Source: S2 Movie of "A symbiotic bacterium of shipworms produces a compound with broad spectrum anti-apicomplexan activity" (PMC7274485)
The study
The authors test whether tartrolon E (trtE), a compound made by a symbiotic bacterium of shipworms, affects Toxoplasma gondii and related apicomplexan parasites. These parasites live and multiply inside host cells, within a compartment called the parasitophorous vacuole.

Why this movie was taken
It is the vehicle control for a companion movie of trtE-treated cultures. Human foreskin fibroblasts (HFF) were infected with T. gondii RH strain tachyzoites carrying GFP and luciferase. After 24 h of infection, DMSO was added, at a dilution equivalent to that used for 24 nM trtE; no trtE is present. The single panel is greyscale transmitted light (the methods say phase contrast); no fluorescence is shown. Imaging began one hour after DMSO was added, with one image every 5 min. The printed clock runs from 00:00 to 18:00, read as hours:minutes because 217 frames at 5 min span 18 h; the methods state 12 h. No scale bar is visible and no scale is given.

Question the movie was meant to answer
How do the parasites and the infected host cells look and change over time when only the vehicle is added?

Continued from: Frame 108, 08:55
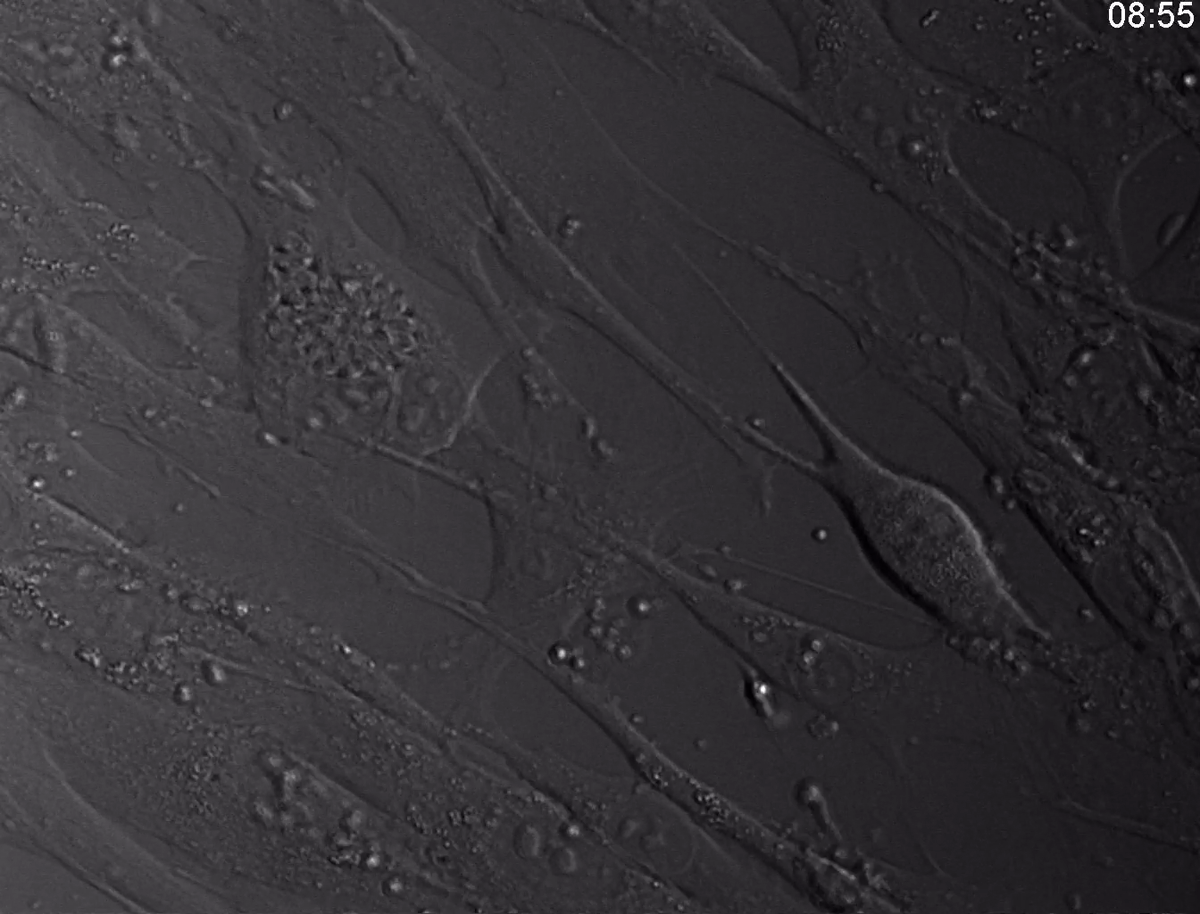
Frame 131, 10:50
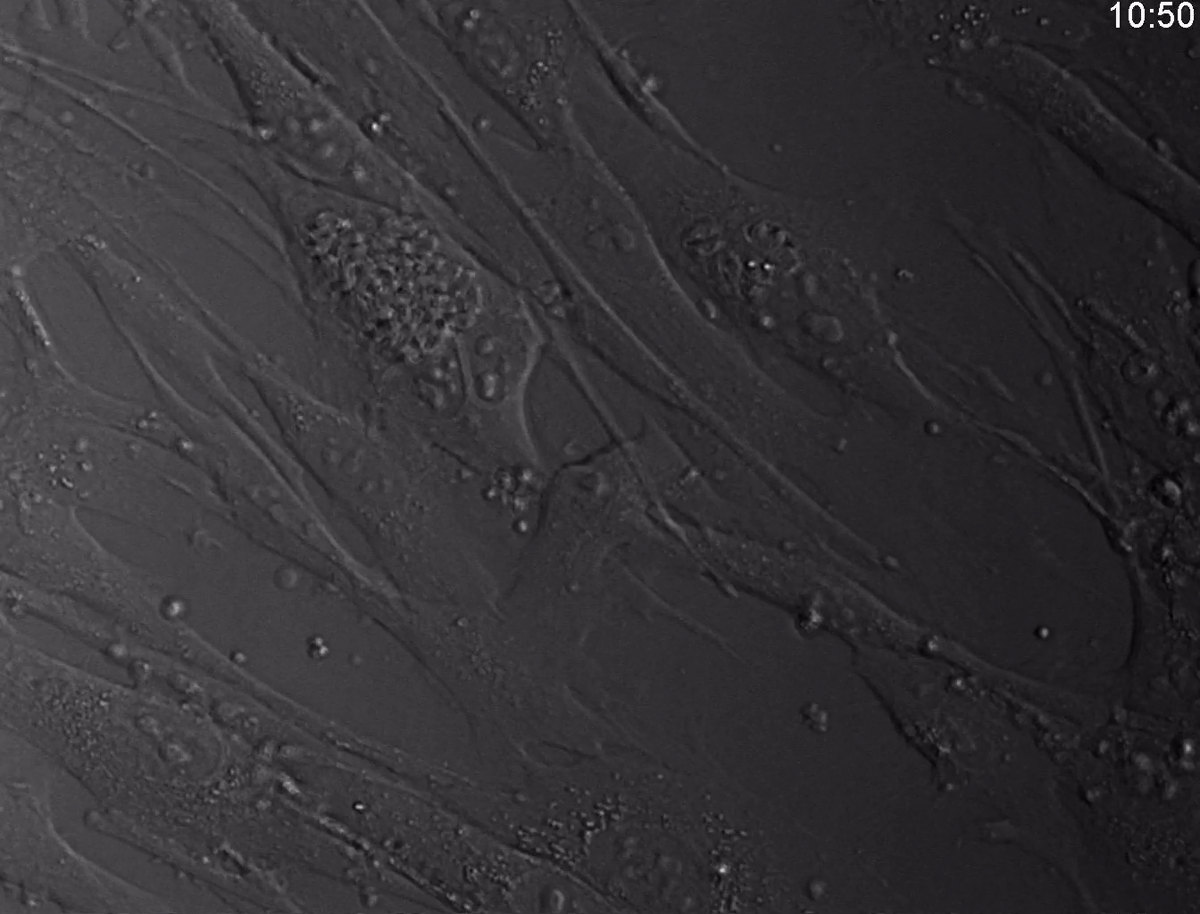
The spindle-shaped fibroblast far from the brood was indeed entering mitosis. It rounds to a smooth lemon by 09:15, is two separate balls by 09:25, and has re-spread by about 10:05–10:10. The daughters draw together again and re-adhere unequally: at 09:45 one is still a ball whose edge lies against its flattening, granular sister. The dark bar across the ball at 09:45–09:50 runs along that contact and is probably the overlap between them. Vehicle-treated cultures therefore still contain proliferating fibroblasts, as the earlier divisions showed.

Next to it, a fibroblast crawls toward the brood, carrying a cluster of ring-like bodies and refractile granules, with its rear still tethered by a taut tail at 10:50. The cluster could be a small or degenerating vacuole, or host vesicles.

The brood stays intact nearly 36 h after infection, with no parasites scattering. Its host narrows and the tachyzoites go from distinct petals at 10:30 to a denser pack of smaller-looking bodies by 10:50. Further endodyogeny is likely, about four and a half hours after the round near 06:15, but host compression or focus could do the same.

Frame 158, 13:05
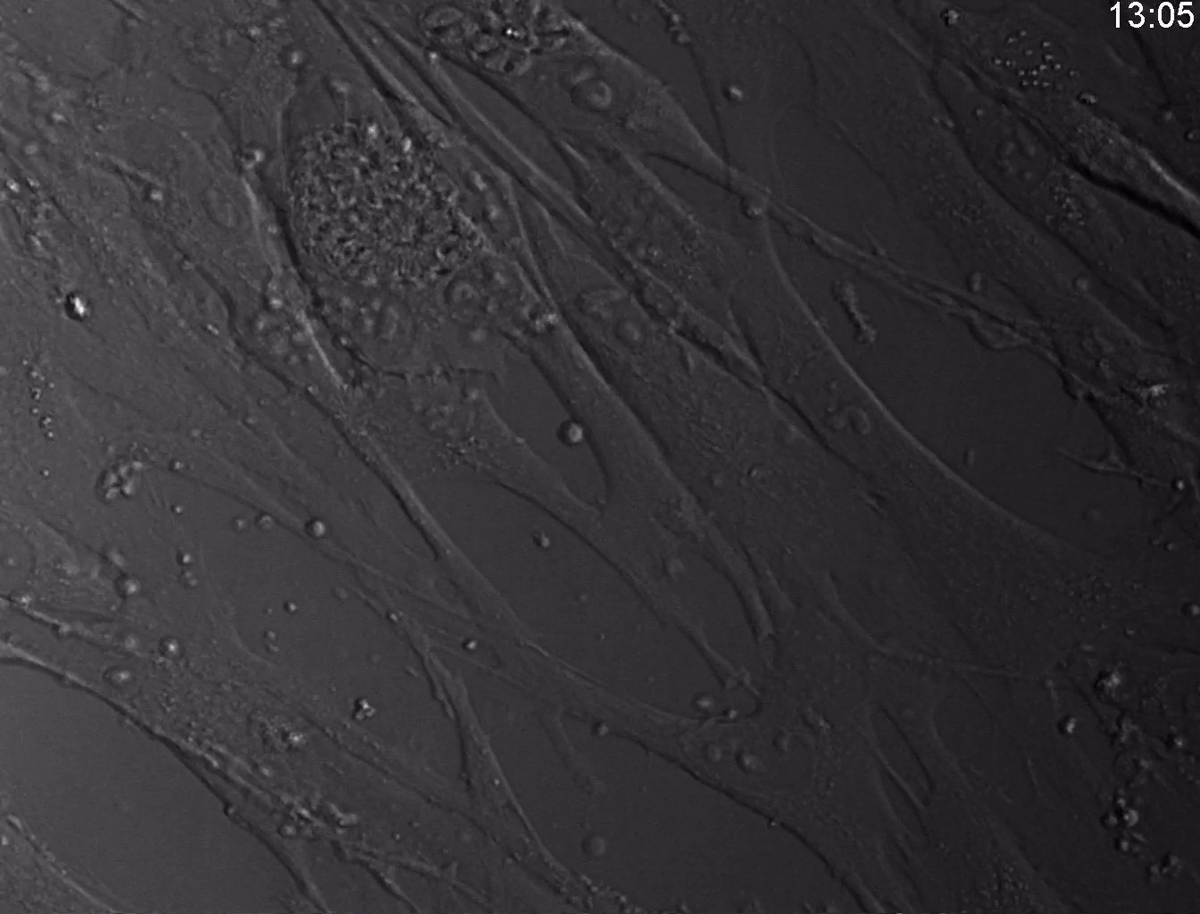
The brood is still replicating in an intact vacuole about 38 h after infection. As its host widens, the cluster goes from a slanted oval at 11:10 to a broad, rounded mass by 12:40. It stays densely packed with slim tachyzoites through 13:05, so compression alone no longer explains the crowding. Another endodyogeny since the plump petals of 10:30 is likely, though flattening also exposes more parasites. None scatter.

The host remains active, spreading a sheet with a ruffled edge below the vacuole by 12:40, probably driven by actin assembly. At 11:10 two oval bodies with nucleolus-like spots lie beside the vacuole, clearly nuclei. A pair was already there at 05:30, before the neighbour divided at 06:00, so they are not products of that division. If both belong to this host, it is binucleate, a state *Toxoplasma* infection promotes in endothelial cells by disturbing cytokinesis (PMC6715697); an overlapping neighbour could still supply one.

The migrating fibroblast narrows at 11:10, re-spreads by 11:35 and crawls past the brood. Its ring-like cluster now shows plump bodies around refractile granules, favouring a small, perhaps abnormal vacuole over host vesicles.

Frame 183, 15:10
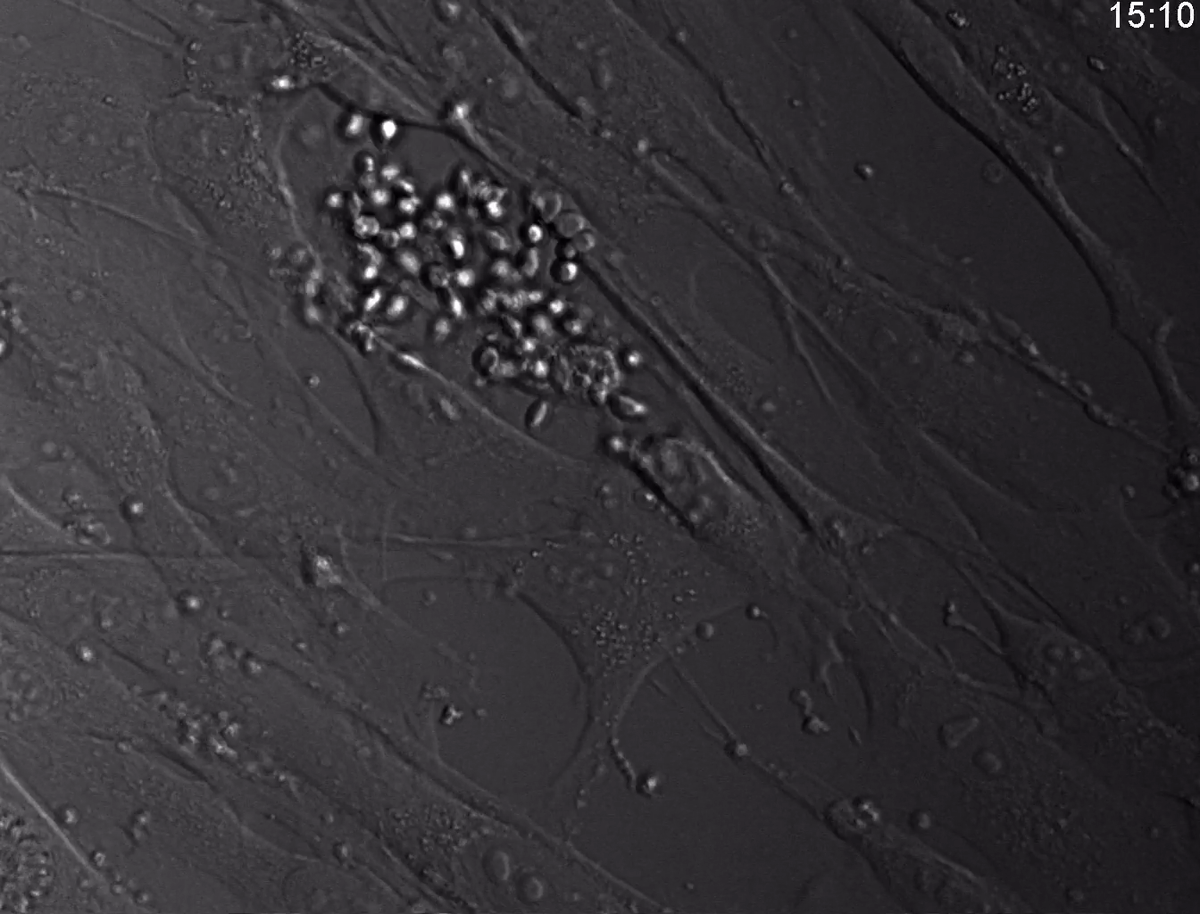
The brood has finally egressed, about 40 h after infection. It is still a packed vacuole in an intact host at 15:05; five minutes later the tachyzoites lie as separate, highly refractile oval and round bodies, several strewn beyond the old boundary. They stand out because host cytoplasm no longer surrounds them. I count roughly 60–70, but they overlap and others may lie below or have left, so this is a minimum: six doublings would give 64 and seven 128.

The host fibroblast has lysed within that interval: its cytoplasm is gone around the parasites, leaving a vesicle-filled remnant at one end and a round, granular body where its nuclei lay. It had been narrowing since about 13:45, with rounded vesicles gathering beside the vacuole by 14:30, so it may already have been failing. Calcium-triggered secretion and motility, with perforin-like protein opening membranes, drive egress in other work; passive release from a dying host could look similar here.

Neighbouring fibroblasts remain spread, so lysis is local rather than a general DMSO effect. Three pale, outlined ovals of tachyzoite size lie in line just inside the adjacent fibroblast's edge, where none was visible at 15:05. They may already have invaded, since host cytoplasm would mute their contrast, but no entry was captured.

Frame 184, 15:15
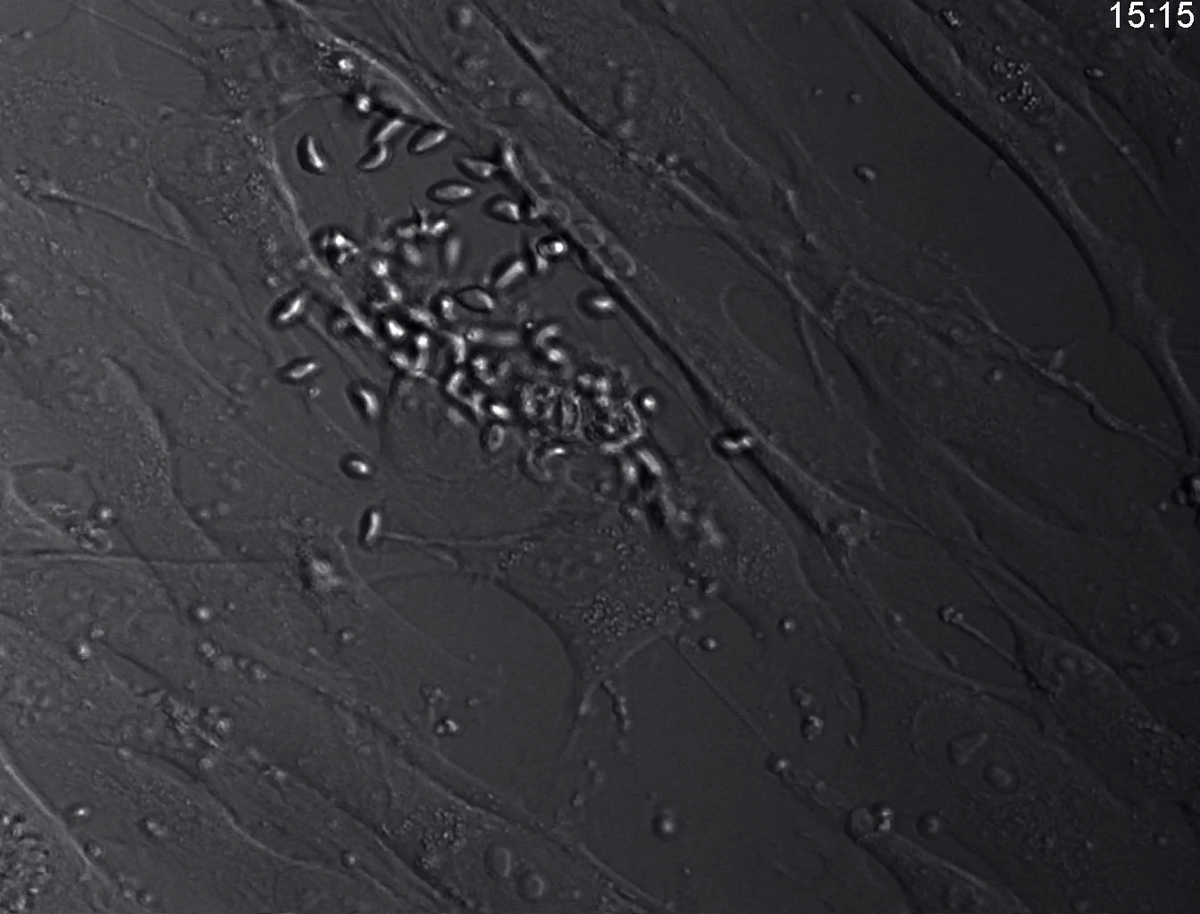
The tachyzoites are now dispersing under their own power, which favours active egress over the passive release I left open at 15:10. Within five minutes the round, bright bodies become slim ovals and crescents, and individuals lie several body lengths away on both sides, some on neighbouring fibroblasts. Fluid flow would tend to carry them one way. Gliding, driven in other work by actin and myosin A beneath the parasite membrane and coupled to secreted adhesins, fits better. The rounder look at 15:10 was probably parasites seen end-on or tilted before they settled flat.

Many remain around a granular residue that is now two round, coarse bodies side by side. They match the two nuclei beside the vacuole before lysis in number, place and rough size, so they are probably the dead host's bared nuclei, their contents condensed. Both being bared together supports a binucleate host. The vesicle-filled remnant of its cytoplasm has largely collapsed.

The three pale ovals along the adjacent fibroblast's edge persist, fainter and plainly on the cell's side of its margin, with bright parasites on the other side. That strengthens early invasion, though no entry was captured. The neighbours remain spread.

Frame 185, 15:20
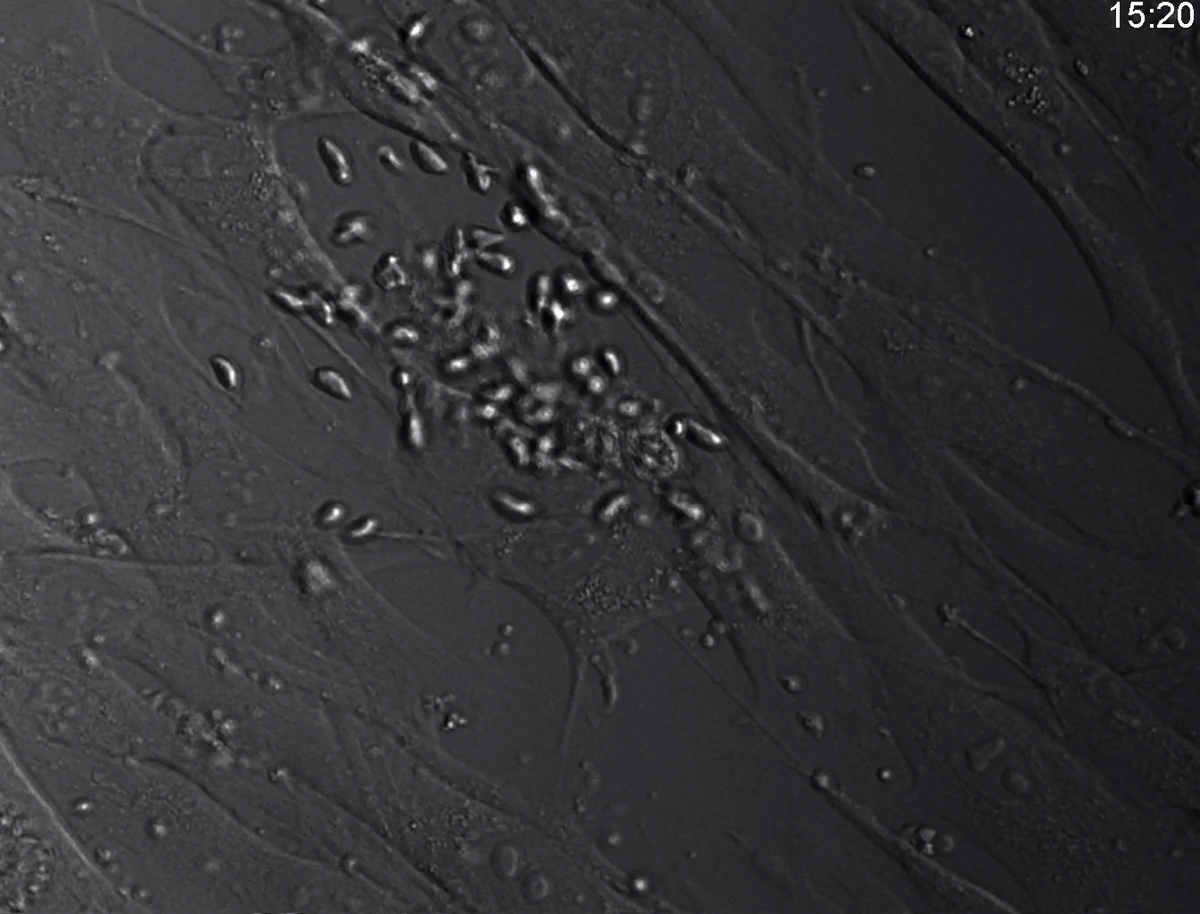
The tachyzoites keep gliding away from the spent vacuole and are probably starting to enter neighbouring cells. In five minutes the central pack thins and almost every free parasite takes a new position or orientation. One lies farther out than any on that side before, and others gather along neighbouring fibroblast edges. This scatter in several directions strengthens active motility over drift, though five-minute sampling cannot trace individual paths.

At least two pale ovals remain along the adjacent fibroblast's edge, slightly farther along it, while the bright parasites around them rearrange. Staying muted and in line supports intracellular tachyzoites carried by, or moving within, host cytoplasm. Fainter ovals beyond the vacuole residue may be new entries too, but could be out of focus. In other work entry takes under a minute, so it could easily fall between frames.

The granular residue persists and shifts slightly, as detached debris would. Neighbouring fibroblasts remain spread, so host lysis is still confined to the original cell.

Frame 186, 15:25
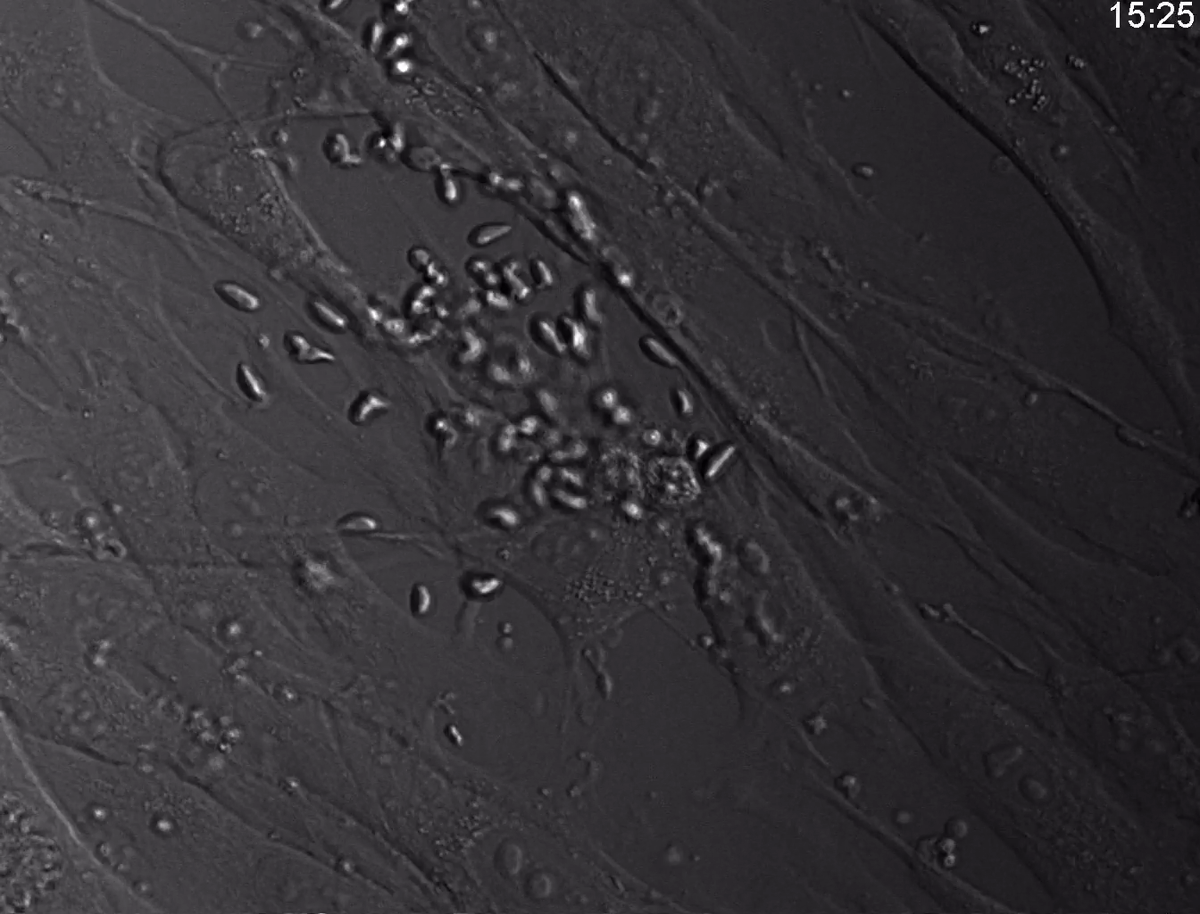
The tachyzoites are spreading onto more neighbouring fibroblasts, and I think one entry is now bracketed in time. A bright parasite lying against the upper fibroblast's edge at 15:20 has a muted oval of matching size at nearly the same spot five minutes later. A tachyzoite taken into host cytoplasm would lose contrast this way, though exchange with a second parasite or a focus change could mimic it. Close by, another stands end-on to that edge by its narrow tip, as if attached apically, the end that leads invasion in other work.

The fibroblast on the opposite flank carries about five free parasites where two lay before, and others have reached the gap beyond the vacuole. The outward spread on several sides continues to favour gliding. Many still crowd around the residue, so departure is staggered.

The earlier muted ovals persist, but the one farthest along the edge moved in step with the residue, so its shift says little about its own motility. The neighbours show no lysis.

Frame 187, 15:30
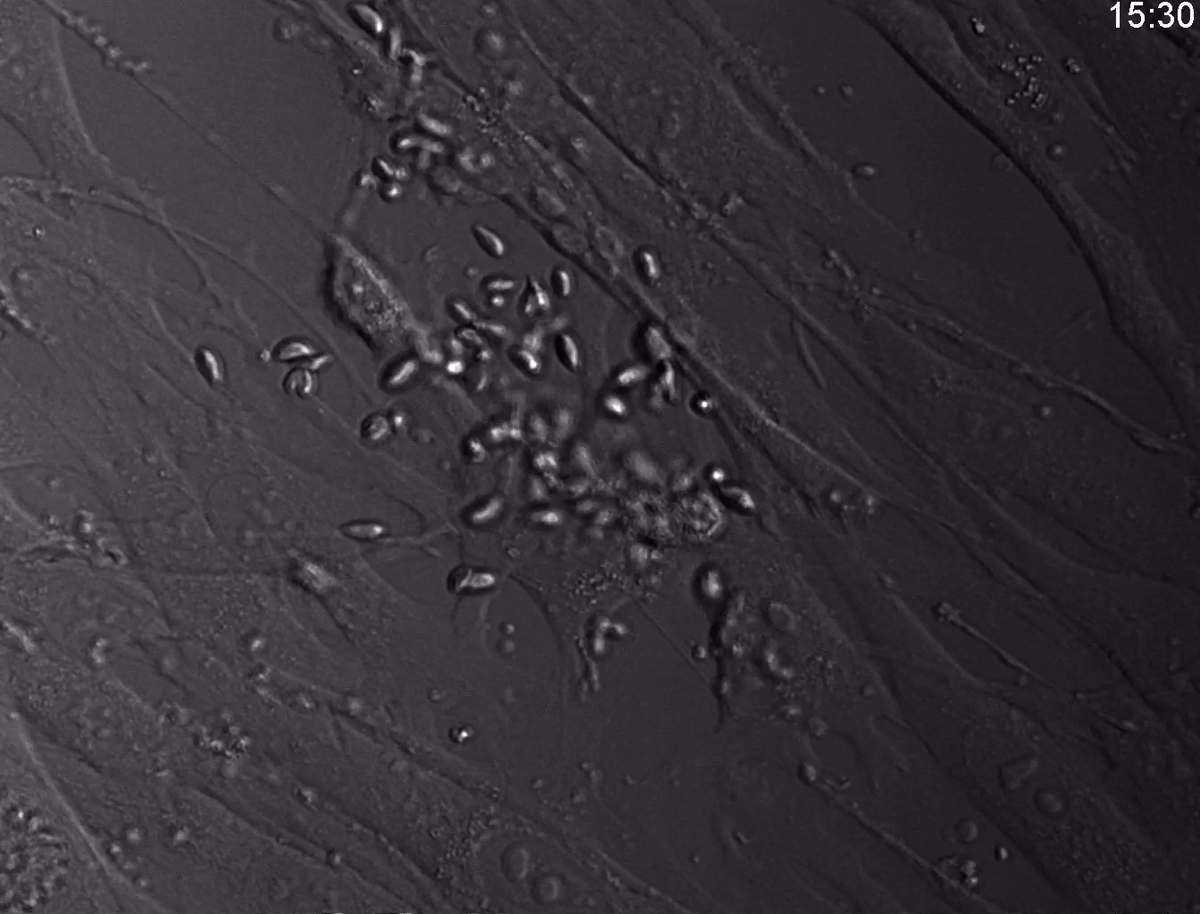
A fibroblast bordering the egress site has abruptly contracted, ending the run in which every neighbour stayed spread. At 15:25 it was a broad, thin sheet. By 15:30 it is a thick, granular spindle with thin tethers at its ends and bare substrate where its sheet lay. Actomyosin contraction with adhesions lost along the sides fits, and its intact outline argues against lysis. Tachyzoites were crowding its end just before, so invasion or attachment may have triggered this, but a fibroblast contracted at 00:40 with no free parasites around it, and others thicken like this on entering mitosis.

Along the upper fibroblast, at least three muted ovals now lie in line within the margin, where two bright bodies were prominent at 15:25. That strengthens the case for multiple entries, though no single parasite can be followed inside.

Free tachyzoites keep changing place and direction around the residue, consistent with gliding. On the opposite flank about half a dozen remain, one tightly curled, while two farther along barely move, so motility is uneven.

